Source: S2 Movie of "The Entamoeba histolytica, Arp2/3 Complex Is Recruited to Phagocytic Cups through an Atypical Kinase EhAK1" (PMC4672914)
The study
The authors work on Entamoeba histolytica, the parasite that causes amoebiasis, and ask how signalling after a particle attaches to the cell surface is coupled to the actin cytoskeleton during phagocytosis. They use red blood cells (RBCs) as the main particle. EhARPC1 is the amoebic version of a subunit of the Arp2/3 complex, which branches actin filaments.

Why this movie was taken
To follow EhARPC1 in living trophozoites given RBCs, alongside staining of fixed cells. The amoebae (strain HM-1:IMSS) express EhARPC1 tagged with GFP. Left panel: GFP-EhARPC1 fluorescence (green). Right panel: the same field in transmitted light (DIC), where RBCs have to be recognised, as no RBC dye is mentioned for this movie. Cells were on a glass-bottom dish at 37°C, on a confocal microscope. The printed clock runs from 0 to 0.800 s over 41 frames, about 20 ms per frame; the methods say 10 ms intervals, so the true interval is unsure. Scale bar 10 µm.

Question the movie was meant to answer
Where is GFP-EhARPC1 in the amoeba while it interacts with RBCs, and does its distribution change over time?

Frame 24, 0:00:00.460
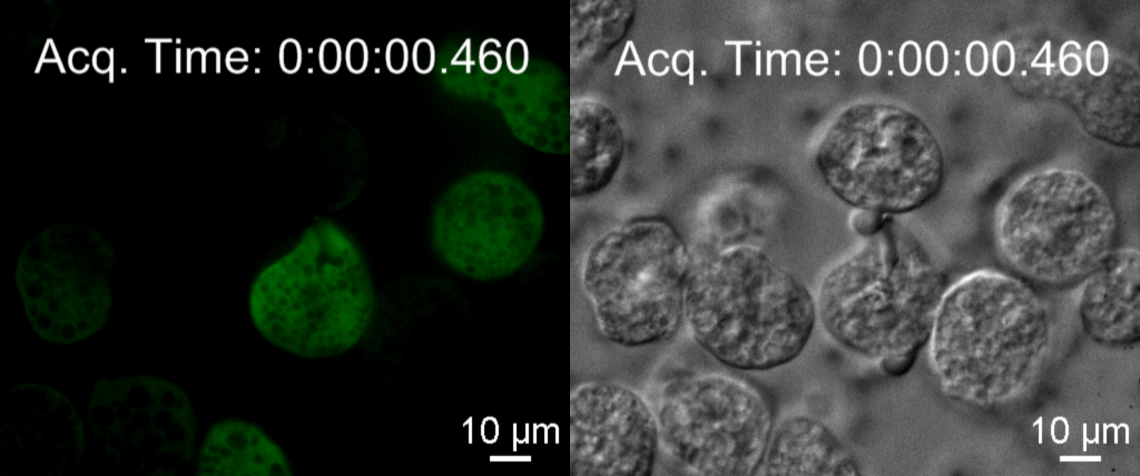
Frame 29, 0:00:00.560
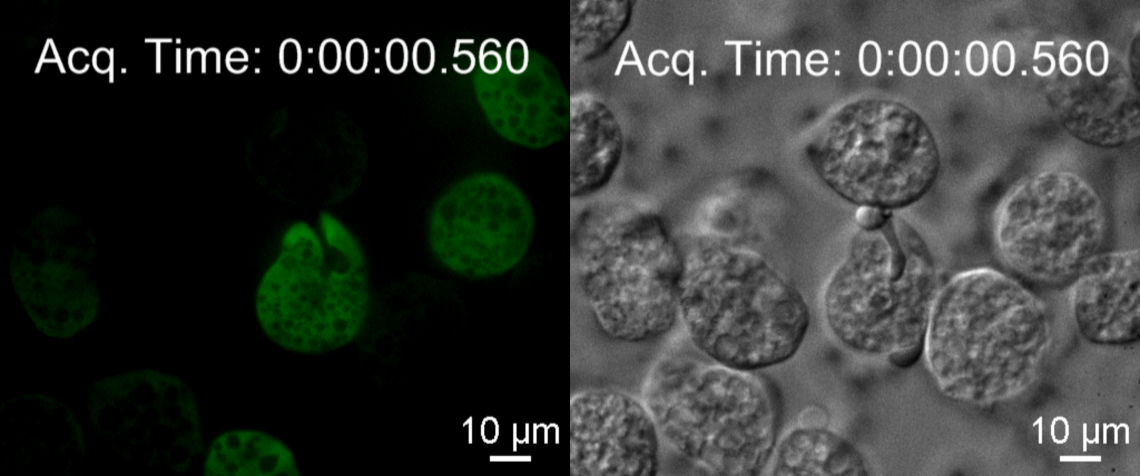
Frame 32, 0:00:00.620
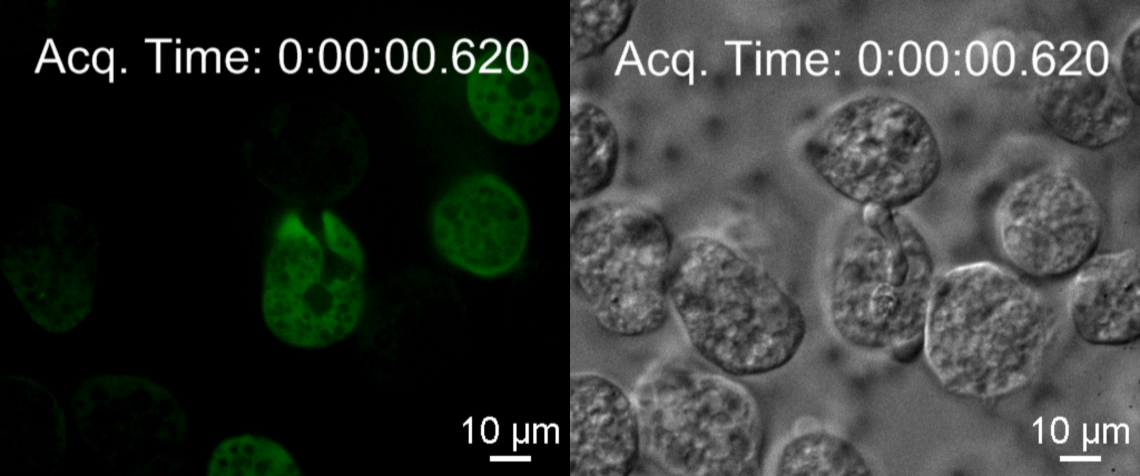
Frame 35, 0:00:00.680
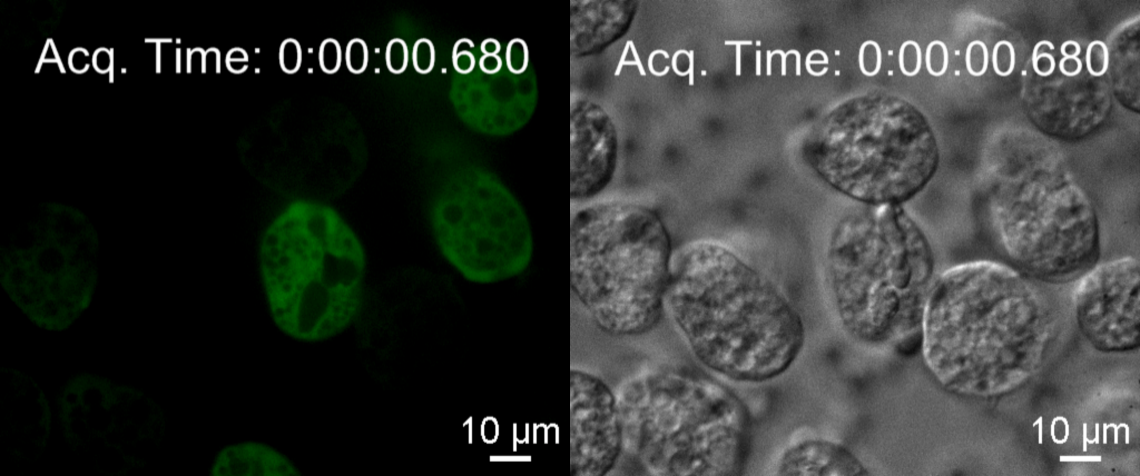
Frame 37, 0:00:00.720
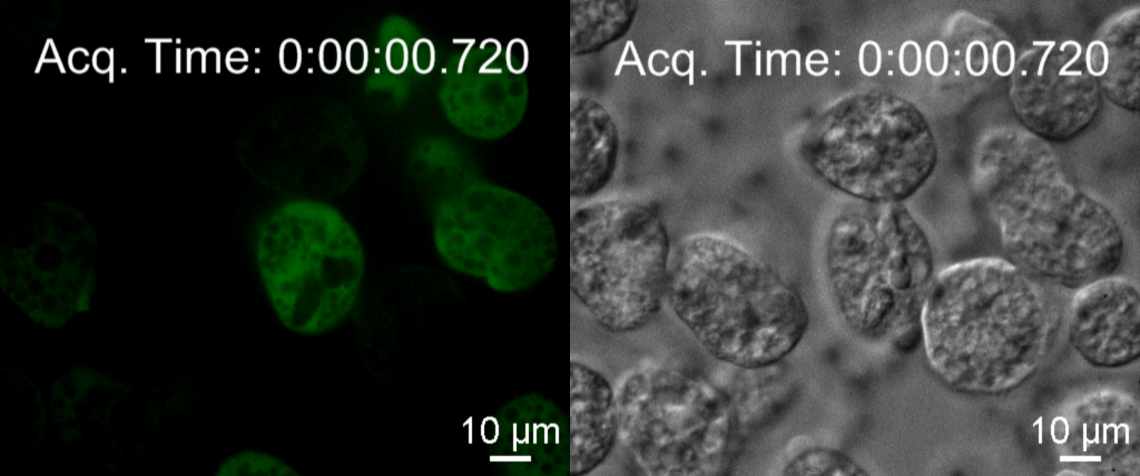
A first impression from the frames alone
Probable red cell drawn through a tight neck as a bead and stalk: outer bead shrinks while inner club thickens. Frames show a smooth outer bead of about 7 µm joined to a stalk more than 10 µm long inside the amoeba. The inner end thickens to a club (frames 24-29), the outer bead shrinks to about 4 µm (frame 32) and then to a speck (frame 35), and the neck widens. Inference: cargo is transferred by squeezing or suction through a constricted mouth, rather than by a wide cup zippering around an undeformed particle. The force would then have to pull or pump from inside, not only push lips outward.

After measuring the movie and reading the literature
Amoeba swallows a red cell as bead-and-stalk
In one filmed event, an amoeba takes in what is very probably a red blood cell as a thin inner stalk joined to a round outer bead; the stalk lengthens while the bead stays about the same size, and the bead then disappears within a few frames, but what moves it, and whether all its contents pass through, was not tested.

What follows rests on one event in one cell. The tests that would settle it (a dyed cargo, z-stacks, stiffened red cells) do not exist in this file, and the one focus control I ran did not clear focus as a contributor.

The central amoeba takes in a smooth body at its upper edge, where it touches a nearly unlabelled neighbour. In transmitted light it is a round bead outside and a smooth stalk inside. At the same place the GFP panel has a dark channel between two bright lips. The authors mark the bead as a red cell and later as phagocytosed; without a dye, identity is very probable, not proven.

The first reader saw the right shapes but not quite the right timing. The bead stays near 6 µm in frames 23-31 while the stalk lengthens from about 12 to 16 µm; it then falls to about 3.5 µm by frames 34-36 and is not seen in frames 37-41. Methods differ over frame 32 (6.0 or 4.4 µm), the circle fit is unstable, and the bright-cap area has no clear trend. Outer loss and inner growth agree in direction but not frame by frame, and club width hardly changes.

The force is untested. Lip GFP rises from about 1.2 to 2.0 times the cell median as the bead starts to go, as closing lips would give, though the apex is also entering the optical plane. Conversely, most of the stalk's added length is inward movement of its tip, about 3.6 µm on hand-set points, which leaves room for a pull from inside or for squeezing at the rim. Nothing here shows suction.

Counts argue against a rule: the bead form occurs in 1 of 2 uptake events in this movie, and in 0 of 1 in S3, where a CHO cell enters by a wide cup. The other three movies do not test it. The paper's fixed images do show drawn-out cargo: a knob outside an elongated cup in Fig 2D and dyed red cells stretched within EhARPC1-rich necks in S2 Fig D. The passages I read do not comment on it, and Figs 4-9 were not opened.

The nearest work I opened shows macrophages constricting soft targets into dumbbells with Arp2/3 and myosin-II, with sudden completion; E. histolytica also makes narrow tunnels when biting live cells. What is left is a clear live example of constricted red-cell uptake in this amoeba: a new case of a known kind.

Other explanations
Percentages overlap, as several may act together.
1. Inward pull or suction as the dominant force, about 25%. For: stalk tip moves inward while the outer bead stays near 6 µm; a GFP-dark void wider than the cargo lies beside the club, either fluid drawn in or a vacuole. Against: bead loss coincides with GFP-rich lips. A squeezing rim gives the same shape. No force test exists here, so pull and suction cannot be told apart.
2. Focus change or covering by the lips accounts for most of the apparent bead shrinkage, about 30%. For: control body fades too; bright-cap area has no clear trend. Against: the dark body at the mouth is enclosed between bright lips in frames 33-35, as closure would give.
3. Trogocytosis, a bite from the red cell or from the upper amoeba, about 10%. For: narrow tunnels are known in this organism; the bead touches the upper amoeba. Against: no bead left in frames 37-41; the stalk is smooth.
4. Tether or bleb between amoebae, about 5%. Against: smooth club end, no granules. The upper amoeba is almost unlabelled, so GFP cannot exclude its material.

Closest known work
Nearest opened: PMC8585483 (passages). Macrophages constrict soft targets with Arp2/3 'teeth' and myosin-II, pull at the cup base early, make dumbbell-shaped targets, and can 'pop' to sudden completion; it cites red cells squeezed by macrophages. Same: Arp2/3-rich constriction, dumbbell cargo, fast end. Differs: macrophages and antibody-coated gels, with forces measured.
PMC4672914 (source, opened): the same event plus fixed dyed red cells in narrow necks; deformation not described in the passages read.
PMC5524646 (opened, passages): long thin tunnels in E. histolytica trogocytosis of live CHO and Caco-2 cells. Differs: bites of nucleated cells.
PMC8616307 (opened, passages): review; trogocytic tunnels, erythrocytes half-internalised by soil amoebae.
PMC3531509 (opened, passages): EhCaBP3 and myosin IB at cup closure, actin at the neck, in erythrophagocytosis.
PMC4066688 (opened by keyword only): no matches for suction, deform, tube, neck.
PMC12716991, PMC7948798 (search abstracts only, not opened): target tension and biting versus engulfment; red cells sinking into macrophages.
From memory, unchecked: older electron microscopy of suction-like red-cell uptake by Entamoeba, which could remove the novelty.
Left as new: only the live bead-and-stalk order of events in one E. histolytica uptake.

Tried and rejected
Circle-template bead fit: unstable (3.3-5.4 µm while the bead looked constant), so not used for timing. Stalk volume by edge detection: caught granules in frames 33-36. Bright-cap bead area: no clear trend, contaminated late. Focus control on a second attached body: fades too and is cropped late, so focus is not cleared. GFP top edge as lip advance: confounded by the apex entering the optical plane. Lip GFP ratio: may be raised by vacuole-free cytoplasm and focus. Suction as a shown mechanism: not supported by any test here. Repeated frames: none.

